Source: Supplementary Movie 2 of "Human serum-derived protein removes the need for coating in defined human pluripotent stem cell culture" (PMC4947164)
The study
The authors test inter-α-inhibitor (IαI), a protein from human serum, added in solution to the defined medium E8 for growing human pluripotent stem cells, and compare it with E8 on plastic coated with a vitronectin peptide (VN).

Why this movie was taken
It is part of the tests of passaging as single cells. HUES1 human embryonic stem cells (passage 60 on the opening card) were split with the enzyme TrypLE and seeded in 6-well plates, either VN-coated (E8:VN) or with IαI added at seeding (E8:IαI). Label-free imaging with an oCelloscope inside an incubator, greyscale, no fluorescent marker; one image every 15 min from seeding for up to 96 h, medium changed about every 24 h. The file opens with a text card for E8:VN; the caption covers both conditions, probably shown one after the other, but this is unsure, as is which one the last frame shows. The caption says the ROCK inhibitor (10 µM) was added; the main text says it was absent. No scale bar is given.

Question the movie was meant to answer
How do singly seeded cells behave over four days in each condition?

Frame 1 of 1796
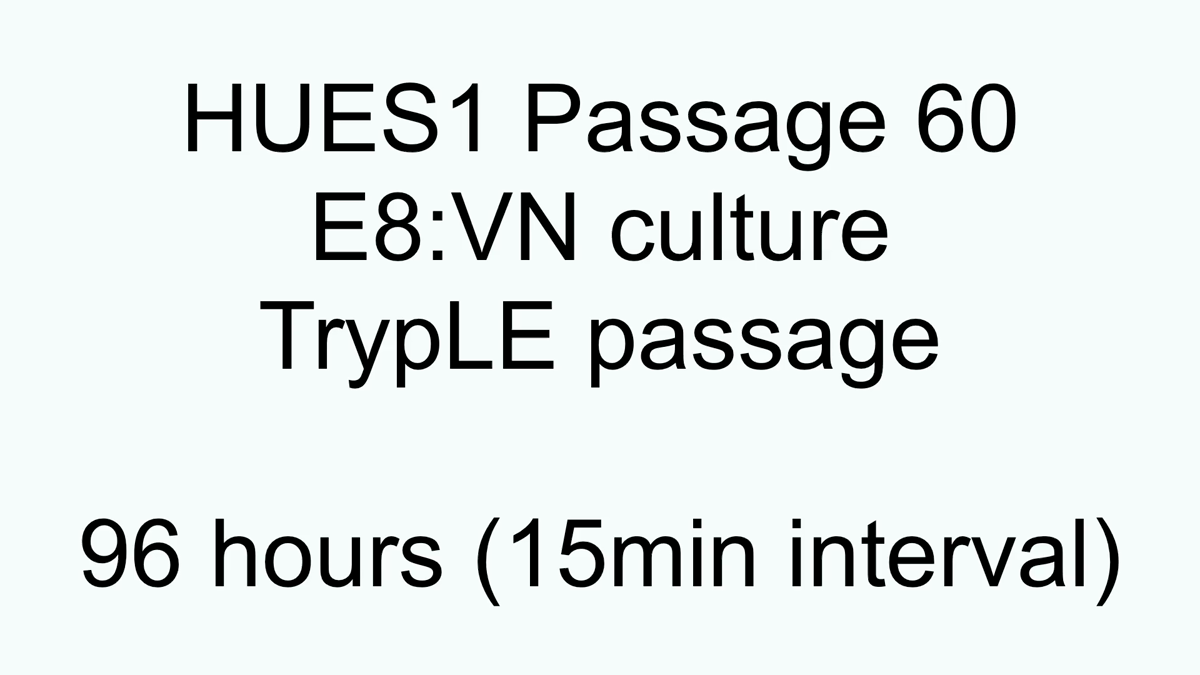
HUES1 human embryonic stem cells normally live as tightly packed epithelial colonies, held to each other by E-cadherin and to the substrate by integrins. TrypLE cuts them into single cells, removing neighbour contacts and old anchorage together. In other work, such dissociation drives ROCK-dependent actomyosin hyperactivity, with blebbing and often apoptosis, unless the cell re-attaches quickly or ROCK is inhibited. Whether the inhibitor was present here is unclear, since the caption and main text disagree, and this matters for reading early survival.

E8 supplies insulin, FGF2 and TGFβ for survival and pluripotency but little adhesive protein, so attachment must come from elsewhere. On the VN coating, the vitronectin peptide offers a ligand mainly for αvβ5 integrin, letting cells spread and signal through focal adhesions. In the other condition, soluble IαI is added at seeding instead, and the test is whether singly seeded cells can then attach, survive, divide and rebuild colonies over four days.

No cells are visible yet: the opening card only announces passage 60 HUES1, TrypLE-passaged in E8:VN and imaged every 15 min for 96 h. This first sequence should therefore be the vitronectin reference; freshly seeded cells would probably start rounded and isolated.

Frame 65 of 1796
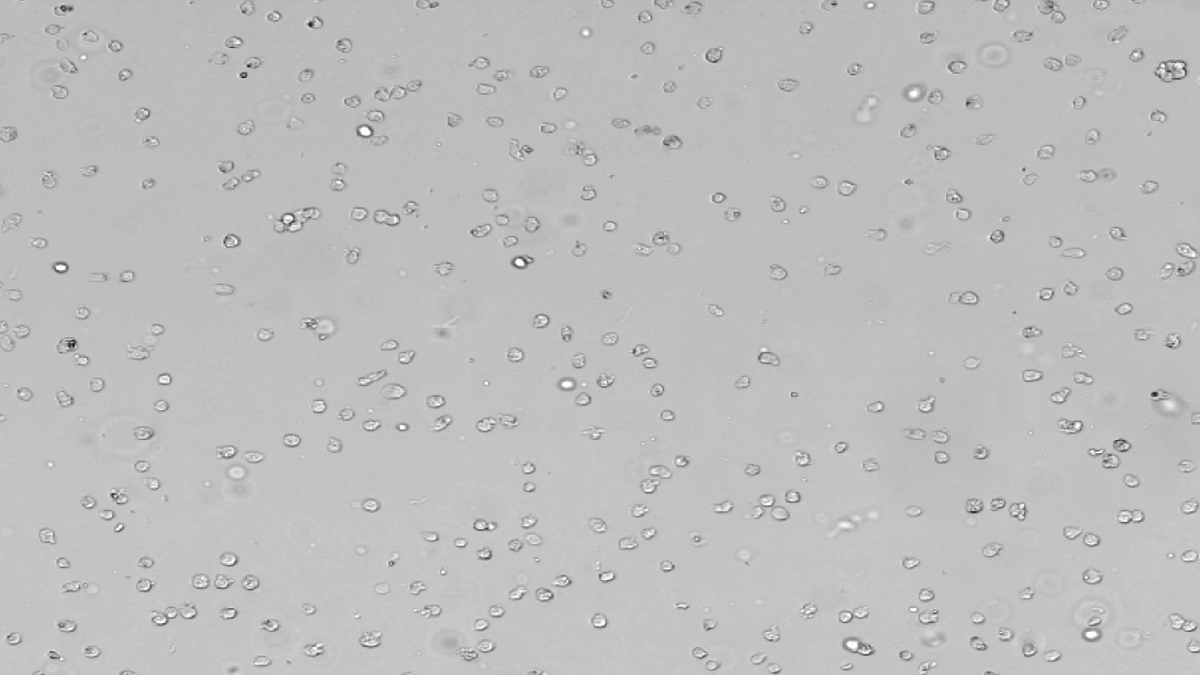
The HUES1 cells have settled on the vitronectin peptide and appear to be in the first stage of anchoring, before colony life resumes. The TrypLE split worked: most cells sit alone, with some pairs and short rows and only an occasional larger clump, so nearly every cell lacks E-cadherin contacts and depends on the substrate.

Most cells lie in one focal plane, as expected once they reach the plastic, while a few blurred ones probably still float above it. Many have lost the bright rim of a suspended sphere and become oval or uneven in outline, which suggests αvβ5 integrins are beginning to grip and actin to push the edge outward. Broad, flat lamellae are still rare. Some lumpy outlines could instead be blebs from ROCK-driven contraction, and a still image cannot separate the two.

Scattered dark, shrunken cells and small fragments are probably dying cells or debris from dissociation. This early view does not settle whether ROCK inhibitor was present.

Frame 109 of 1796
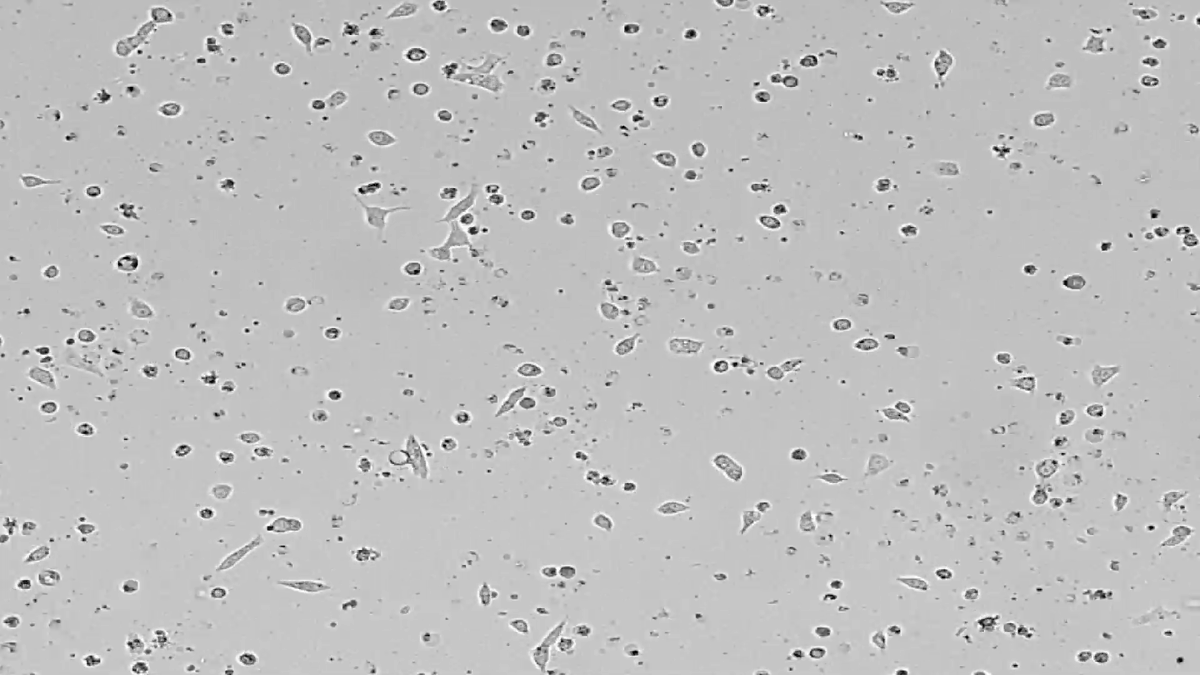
The HUES1 population is splitting into two fates: many cells die while a minority anchors and spreads. Dark, shrunken bodies, clusters of fragments and pale ghost-like remnants are now common, consistent with apoptosis followed by membrane breakdown. The shift was abrupt early on, though a simultaneous change in contrast and apparent field prevents tracing individual cells through it. The loss then continued more gradually, so some of the lumpy outlines I hesitated over earlier were probably blebs on failing cells.

Survivors have become spindle-shaped, triangular or multipolar and some touch in small groups. Several keep their place while slowly reshaping, so the vitronectin peptide probably supports stable integrin adhesions, with actin extending the edges. Other cells remain rounded or oval, perhaps weakly attached. Neither compact colonies nor clear divisions have appeared.

Such loss fits dissociation-induced actomyosin hyperactivity without effective ROCK inhibition, but handling damage or poor attachment could also contribute.

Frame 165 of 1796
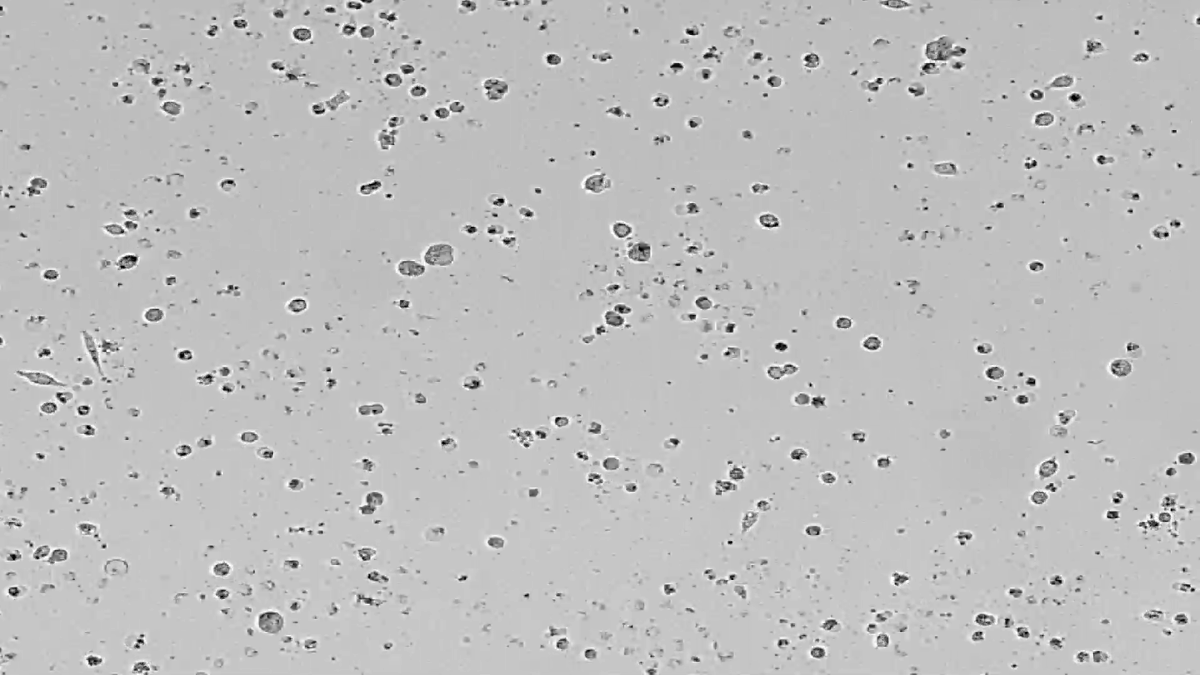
The vitronectin-seeded cells are losing their hold: most of those that had spread have now retracted, and the culture is failing rather than rebuilding colonies. At first several survivors lengthened and crawled, and touching neighbours separated. Then, mostly in the later part of the interval, they pulled in their processes. Two spindle cells became adjacent large, grainy spheres, while another rounded up and then turned into dark, lobed bodies. Only a few elongated cells remain, including two side by side.

This corrects my earlier reading: adhesion through the peptide was real but transient for most cells. Contractility probably outpaced weak adhesions, and lost integrin signalling then favoured anoikis, with no E-cadherin contacts to buffer it. Mitotic rounding could explain individual spheres or doublets, but no daughters clearly re-spread. Depleted medium or late damage from dissociation remain possible. The continuing loss fits absence of effective ROCK inhibition, without proving it.

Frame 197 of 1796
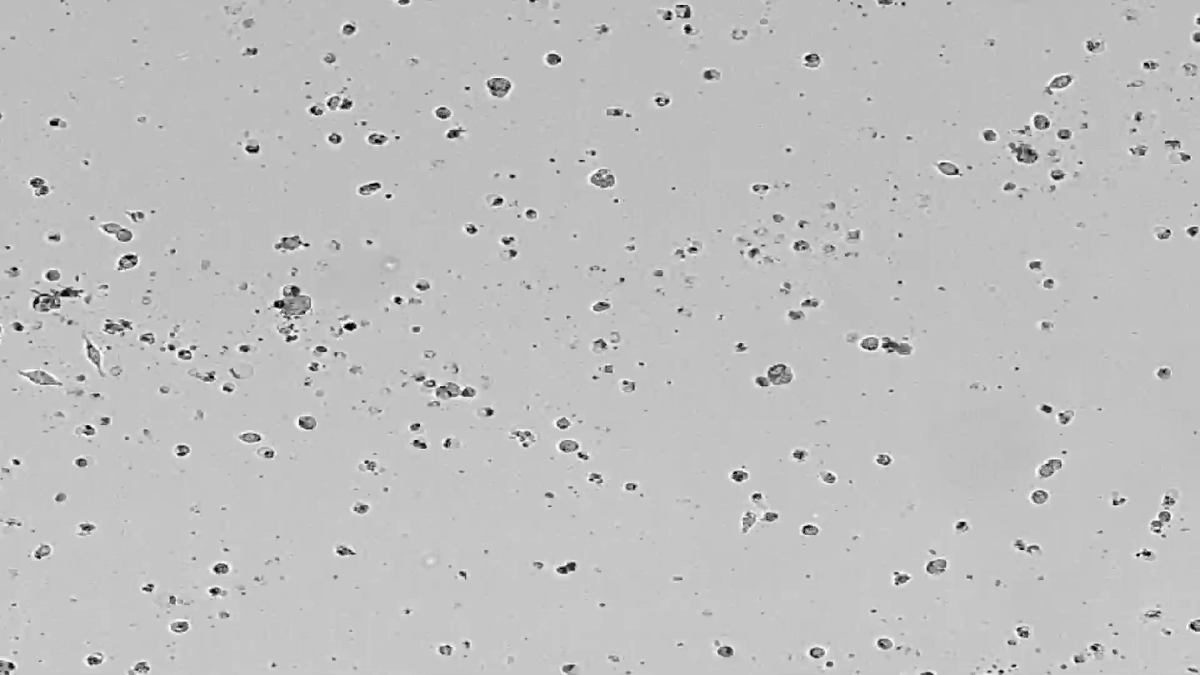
Detachment now dominates the vitronectin culture: many HUES1 cells are loose bodies carried by the medium, and only a thin set stays anchored. The two large grainy spheres held their place at first, then left it, which fits completed detachment and weakens mitotic rounding, since no daughters spread there. Rounded cells and fragments shift between images and the lower part of the field thins out, so the fall in number probably reflects drift as well as death.

Some loose cells gather with dark fragments into lumpy clusters that change shape and position. These are probably passive aggregates, held by sticky debris or residual E-cadherin, because they neither flatten nor compact into a colony.

The two neighbouring spindle cells keep their positions but shorten slightly, as do a few small pointed cells elsewhere that stay put. Their integrin adhesions apparently still hold, yet they neither migrate far nor clearly divide. A round cell now touches one of them, most likely a drifting arrival.

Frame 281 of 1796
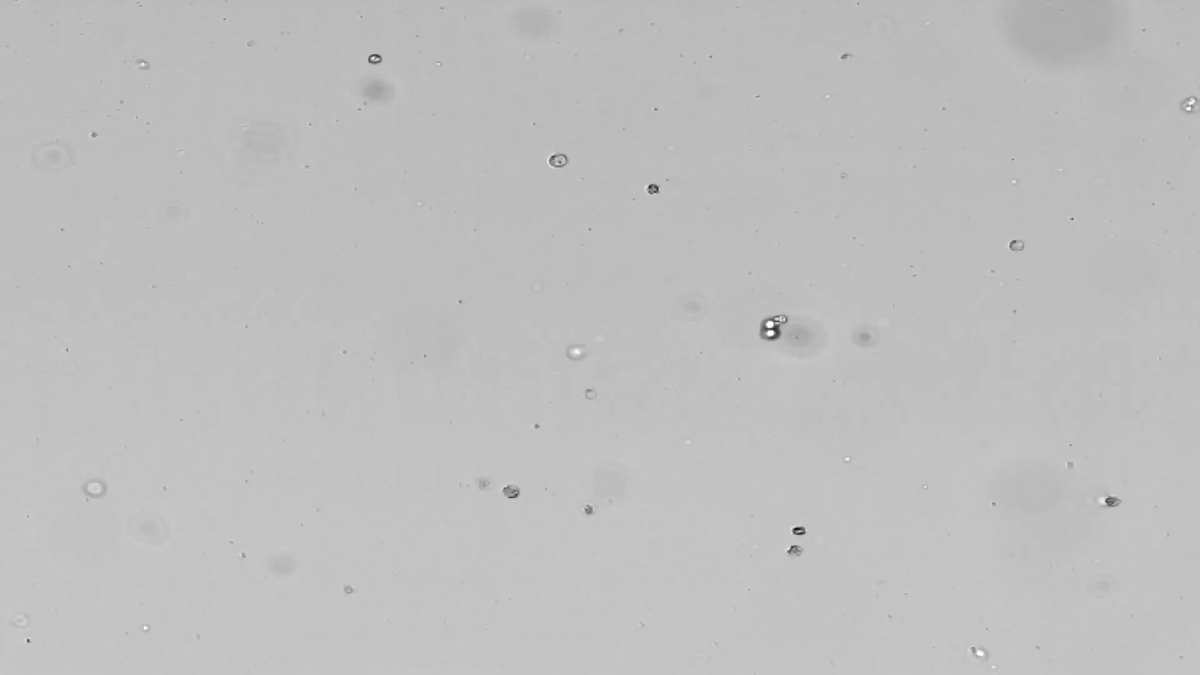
The vitronectin culture has almost emptied, first through continuing death and drift and then through one sudden wash. The two neighbouring spindle HUES1 cells died where they stood: early on, both collapsed almost together from smooth spindles into clusters of dark beads, and the beads stayed at the same two spots for over an hour. That is what apoptotic fragmentation of attached cells looks like, so in these two death came before detachment; their adhesions had not simply let go. Elsewhere, large grainy cells and dark fragments gathered into loose aggregates that changed shape, drifted and left without flattening, which supports passive clumping over colony formation.

A few cells kept their grip longer. One oval cell stayed in place while it rounded and darkened, probably also dying while attached, and a small pointed cell held its position until just before the clearance.

The clearance removed cells and debris together, too abruptly for death alone. The fine marks on the substrate carry over with a displacement of only about a tenth of the field, so this is the same well and largely the same area. A medium change that flushed weakly attached cells and nudged the plate is therefore the best explanation, although low contrast just afterwards exaggerates the emptiness. The few remaining bodies are small, rounded or shrunken, some blurred and perhaps floating. None is clearly spread, so little visible here could restart a colony.

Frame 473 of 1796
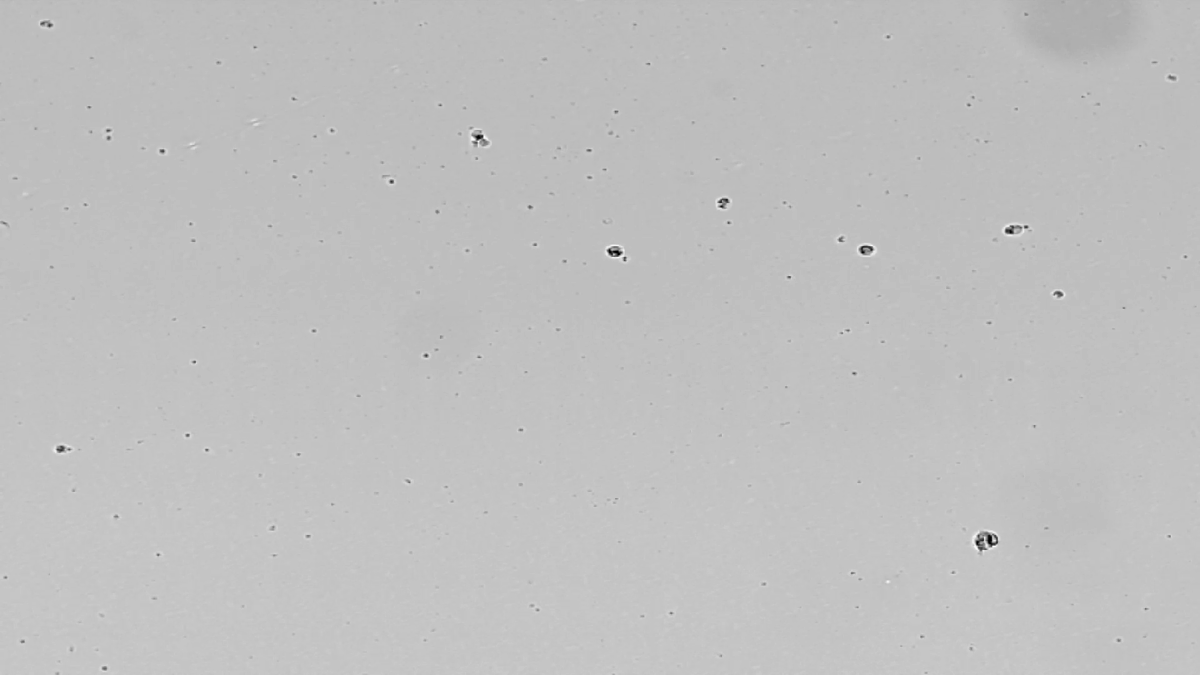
The last HUES1 cells on the vitronectin peptide are breaking up in place, and nothing visible suggests recovery. Two compact oval cells, probably the same ones already present after the clearance, kept their positions for most of the interval, so they were attached or at least stuck. They darkened and became lumpy, then, late on, each became a cluster of small granules, which fits apoptotic blebbing and fragmentation; one now leaves only a small oval remnant with a satellite body.

The number of dark bodies rose early and then fell. That rise probably reflects loose cells and debris settling or drifting into focus, not proliferation, because most of these bodies did not stay and none divided or spread. This supports a flush by medium change over a switch of sequence. The larger lumpy body low in the field arrived only at the end, probably as a drifting aggregate.

Without spread cells, integrin survival signals and E-cadherin contacts are presumably minimal, so anoikis remains likely.

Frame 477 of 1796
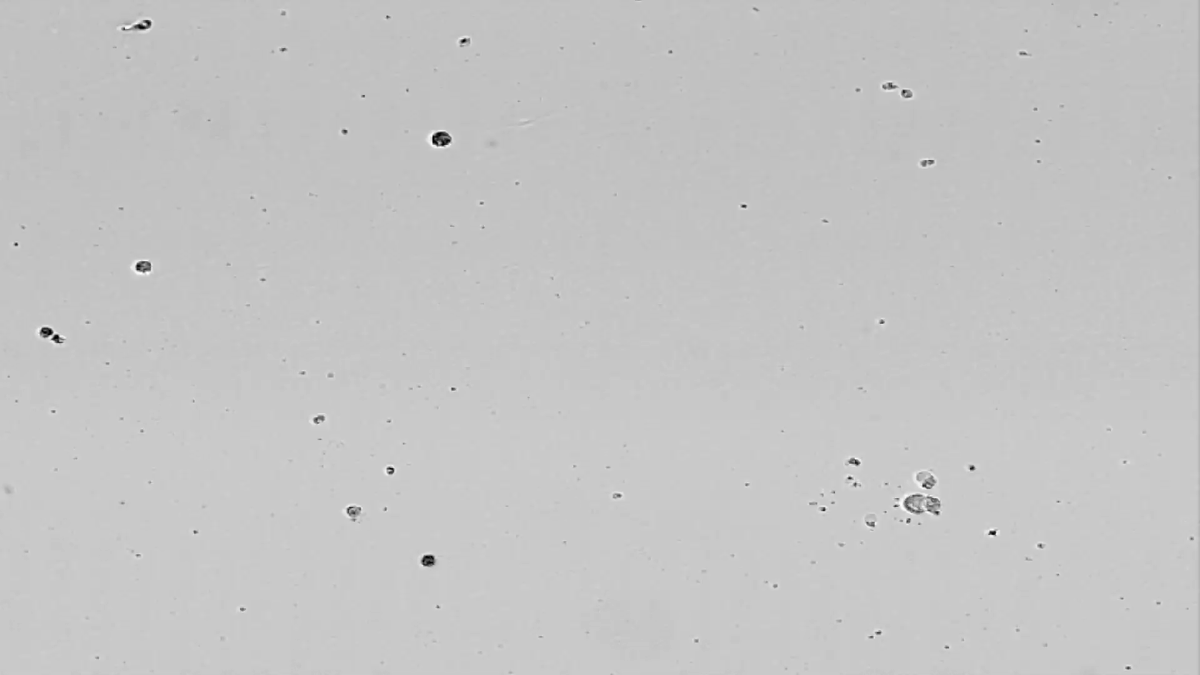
The vitronectin culture is still failing, but this abrupt change probably comes from handling, not from a new response by the HUES1 cells. Up to the step, most bodies kept their places while the lumpy aggregate rolled along and changed shape, which supports a loose clump over an attached colony. Then cells, debris and even the fine marks on the substrate were replaced together, which neither death nor flushing of loose cells would explain. This differs from the earlier clearance, when the same substrate marks stayed in view after a small displacement. A medium change that moved the plate much further is likely, though a change of sequence remains possible.

The newly visible cells therefore cannot be counted as arrivals or survivors. Most are small, dark and rounded. One group shows pale, swollen bodies with granules gathered at one side and fragments around them, probably late apoptotic cells losing membrane integrity (secondary necrosis). One tailed cell might retain a process, but no cell is clearly spread.

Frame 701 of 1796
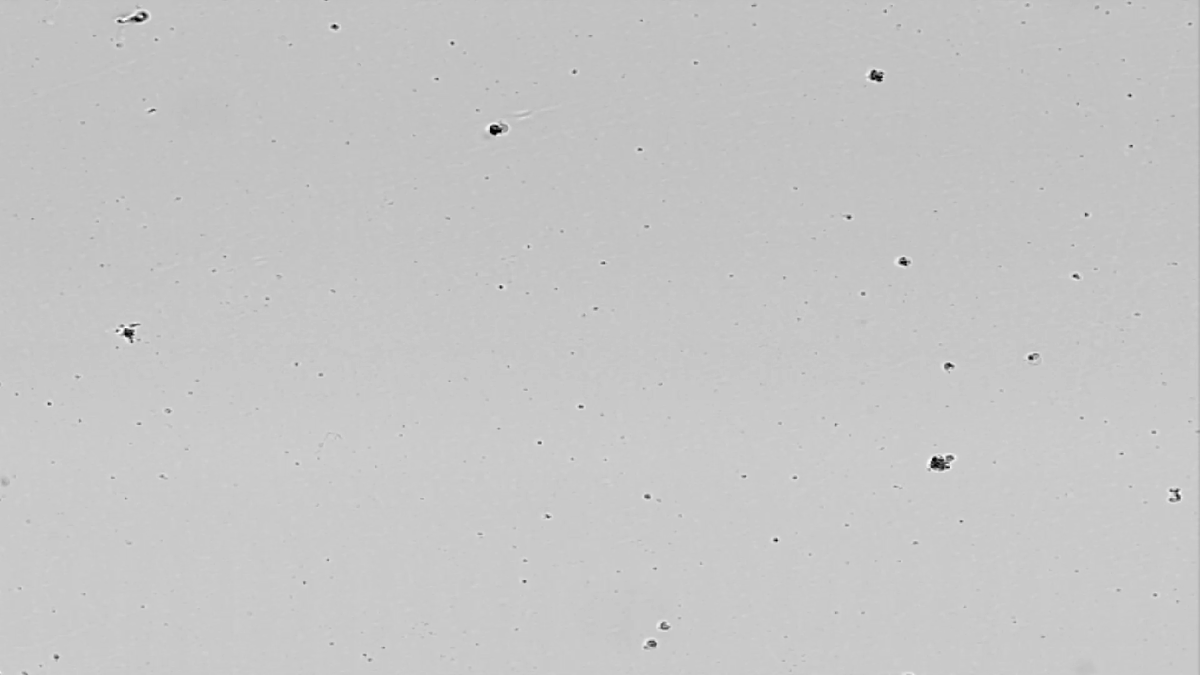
The vitronectin culture now looks functionally dead: what remains are mostly loose HUES1 remains moving over a substrate that no cell colonises. The plate held still this time, since a fine scratch and many tiny specks keep their places, so the changes are real movement of cells. The swollen, probably necrotic group disappeared early while dark bodies briefly became more numerous, then thinned out. As almost none stayed put, this was probably drift and settling of dead cells, not division.

A lumpy aggregate arrived midway, shifted sideways, then stayed near one spot late on without flattening or growing. It has probably snagged through sticky debris, as integrin-driven anchoring should produce spreading. A dark body with a pale bulge, newly arrived beside the scratch, fits late membrane failure.

The tailed cell stayed in place with almost no reshaping, so its "process" is more likely a stuck remnant than an active protrusion. With no spread cells or cell sheets visible, recovery in this field is unlikely.

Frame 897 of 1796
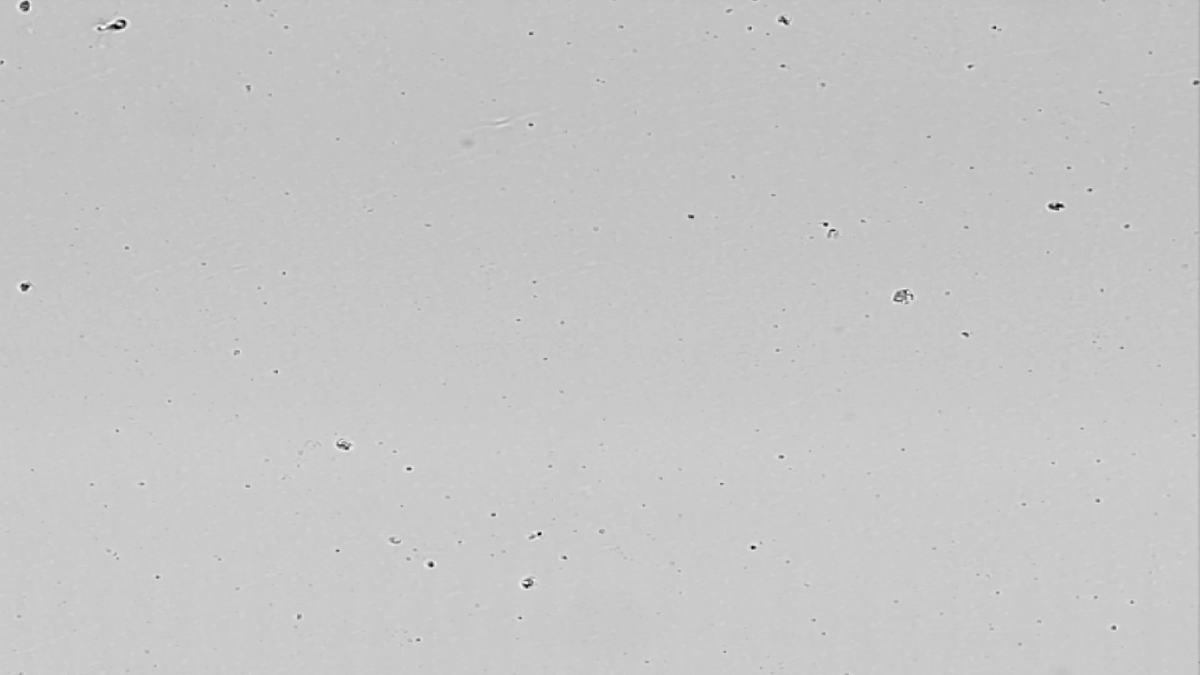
The vitronectin culture shows no living population, only HUES1 remains carried about by the medium. Early on, the dark lumpy aggregate changed shape. Then the plate shifted slightly, the body beside the scratch and the star-shaped remnant were gone, and many pale, granular bodies appeared together. A third medium change probably stirred up dead cells; nothing suggests division. The aggregate soon left too, so the snagging I proposed was only temporary.

Afterwards the bodies thinned out again. What seems to be one pale granular cluster crossed much of the field at a fairly steady pace, changing outline without extending processes. That fits passive drift of a disintegrating clump, since a crawling cell would need adhesion and lamellae. A few small dark bodies stayed fixed without enlarging, as did the tailed remnant, so they are probably stuck debris.

If the file holds two equal sequences, this is near the end of the four days: in this field, these singly seeded cells failed to rebuild a colony. Missing ROCK inhibition could explain that, though the frames cannot prove it.

